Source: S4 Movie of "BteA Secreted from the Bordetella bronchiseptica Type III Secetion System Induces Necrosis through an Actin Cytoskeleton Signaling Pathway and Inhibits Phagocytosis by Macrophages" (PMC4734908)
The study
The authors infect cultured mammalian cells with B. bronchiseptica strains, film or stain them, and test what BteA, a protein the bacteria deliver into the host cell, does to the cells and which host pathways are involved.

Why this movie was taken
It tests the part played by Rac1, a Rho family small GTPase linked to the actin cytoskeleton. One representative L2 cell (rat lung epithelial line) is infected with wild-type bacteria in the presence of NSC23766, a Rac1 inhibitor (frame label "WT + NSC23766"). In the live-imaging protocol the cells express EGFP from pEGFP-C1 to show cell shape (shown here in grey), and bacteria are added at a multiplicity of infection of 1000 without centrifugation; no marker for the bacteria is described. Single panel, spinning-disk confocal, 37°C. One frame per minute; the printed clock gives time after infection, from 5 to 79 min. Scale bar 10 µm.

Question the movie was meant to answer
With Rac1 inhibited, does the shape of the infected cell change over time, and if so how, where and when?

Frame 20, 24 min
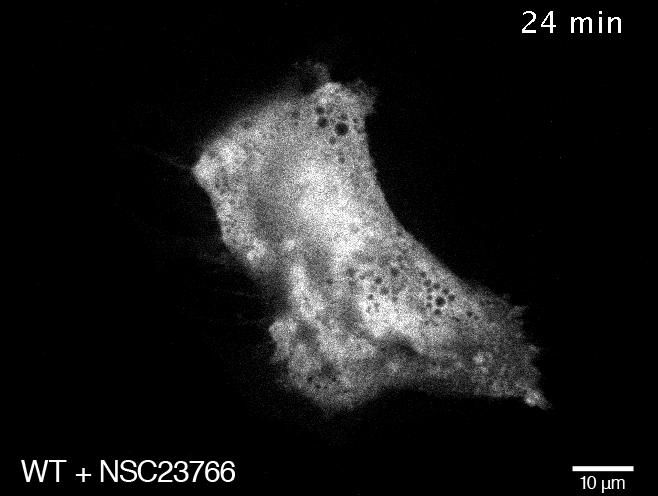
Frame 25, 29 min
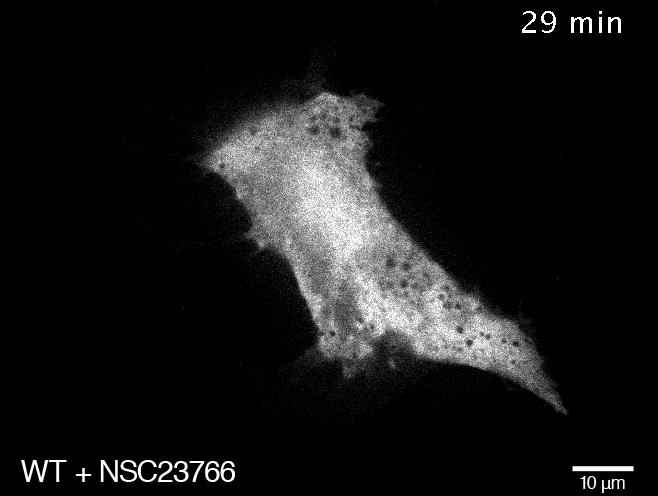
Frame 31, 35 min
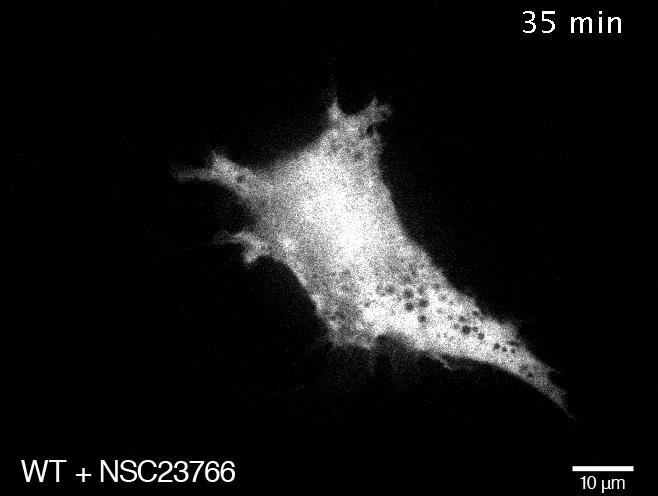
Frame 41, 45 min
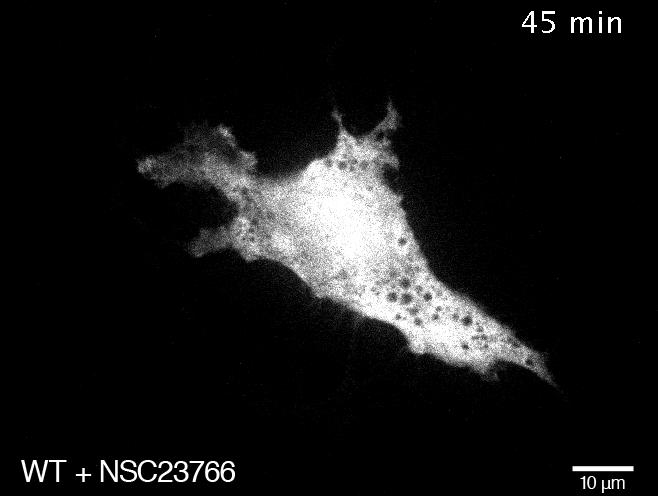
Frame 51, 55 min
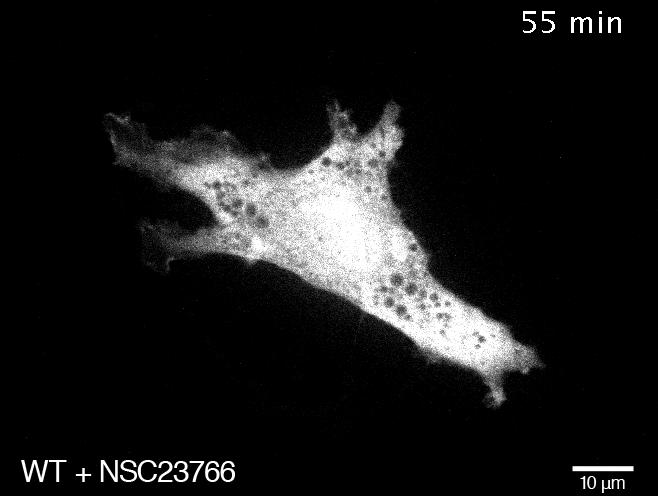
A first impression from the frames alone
After contracting, the cell re-extends only into ground it had covered before, and its left arms stop near the original border. Seen: the upper-left corner withdraws by about 15 µm by 24 min. An arm then grows back over about 25 min, and by 55-59 min its tip lies almost where the corner was at 5 min, then stalls. The lower-left arm also slows close to the old left border, and the regrown upper prong stays inside the old upper extension. The notes raise re-covering of old adhesion sites but not this match in end point. Known: retreating cells leave retraction fibres and matrix or integrin residue that can guide re-spreading. Inference: the late 'protrusion' may be guided refilling of a remembered footprint along surviving tethers, rather than free Rac-type lamellipodia. That would lessen the puzzle of sheets forming under NSC23766. The match is judged by eye on small frames.

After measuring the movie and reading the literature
Two regrown cell arms stop near old border
After shrinking, one cell infected with Bordetella regrew arms mostly over ground it had just left, and two of its four regrown projections stopped at the old border, but one crossed it, and one film cannot show that the cell was following its old outline.

What can be kept is narrow. In one NSC23766-treated cell, 2 of 4 regrown projections come to rest at the border the cell held before it contracted. The claims that regrowth stays only on old ground, and that surviving tethers guide it, did not pass the tests I could run.

Tests against come first. An upper-right knob spreads up to 5.2 µm and 40 µm2 beyond the old outline. Only about 5% of regained area is new ground, but 7-20% of random placements of the same projections do as well, because most vacated ground lies on one side. Edge speed over the whole cell shows no drop specific to the border, and only a modest one on the left. Thin residue predicts later refilling far from the cell but not near it, and shifted patterns do as well in 18-29% of trials. A large residue-bearing area at lower left was never refilled.

Evidence for it is confined to the left arms. The field does not drift. The upper-left tip advances about 10 µm at 0.6 µm/min, then stops within 0.3 µm of the old border; the lower-left tip slows from 0.8 to 0.05 µm/min and rests 1.3 µm inside. Both stop 4-9 min before the collapse, while the upper prong still advances. The arms meanwhile broaden along the border, and the lower one lies along a curved residue visible since 28 min.

The untreated wild-type cell also contracts and re-extends, but it is not a clean repeat. Two of three lobes end within about 3.5 µm of the outline just before shrinkage; the third goes 5.5-8.4 µm past it, and the figures depend on threshold. ΔBteA and uninfected cells do not contract, so they cannot test the idea.

What is seen is the position and timing of the arms. Untested are the cause, any adhesion or matrix residue, and any bearing on Rac1: re-extension happens without the drug, and no movie measures Rac1.

The paper reports shrinking, ruffled spreading and collapse, also with the drug. Its S1 Fig, which shows this experiment, could not be opened. The nearest known result is footprint refilling along retraction fibres after mitosis; footprint edges also turn migrating cells, while fibre tips slide in detaching interphase cells. This is at most a possible new instance, from one cell. Many cells with labelled adhesions are needed.

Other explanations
1. Geometry and chance (about 35%). Vacated ground lies mostly left and below, so re-extension there lands inside anyway. For: slide null 7-20%; no whole-edge barrier. Against: two tips stalling within 1.3 µm of the border.
2. Limit on arm length from tension, membrane or volume (about 15%). For: tips stop before lysis. Against: upper prong still advancing, arms still broadening, mean image brightness in the frame still rising to f58 (total area also rising).
3. Protrusion with no substrate memory (about 5% for the left arms; the likely reading for the upper-right knob and the WT upper-left lobe). For: both cover ground beyond the outline. Against: left tips.
4. Artefact: drift excluded. Display gain varies and late frames saturate, so faint edges are uncertain; WT distances shift by several µm with threshold.

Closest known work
Nearest, opened: PMC7614879, cells leaving mitosis respread along retraction fibres and retake the mother's footprint. Same: refilling an old shape. Differs: mitosis, quantified over many cells.
PMC8257581, opened: MDCK cells lay down fibronectin/laminin and reverse at the footprint edge, with overshoot. Differs: migration over hours.
PMC10165398, opened: fibre tips slide in interphase cells rounding after Accutase, against assuming mitotic-type memory here.
PMC3817791, opened: Rac-null fibroblasts spread by filopodia with cytoplasm filling between.
PMC11633230, opened: BteA causes blebbing in HeLa; passages read do not describe re-spreading.
Left as new: only the setting (BteA-dependent contraction in an interphase cell) and 2 stalled arms in one cell.

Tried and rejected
Drift as the cause of the match (zero). Collapse cutting the arms short (they stall earlier). Isotropic null in WT: uninformative, 0% outside. First fibre test failed on a coding error; rerun, null not beaten. Edge speed against distance to border as evidence of a general barrier: rejected. WT as a clean replicate: rejected, since regained area beyond the pre-shrink outline is 6-36% by threshold and one lobe overshoots. My first version put the footprint reading at 60%; lowered.

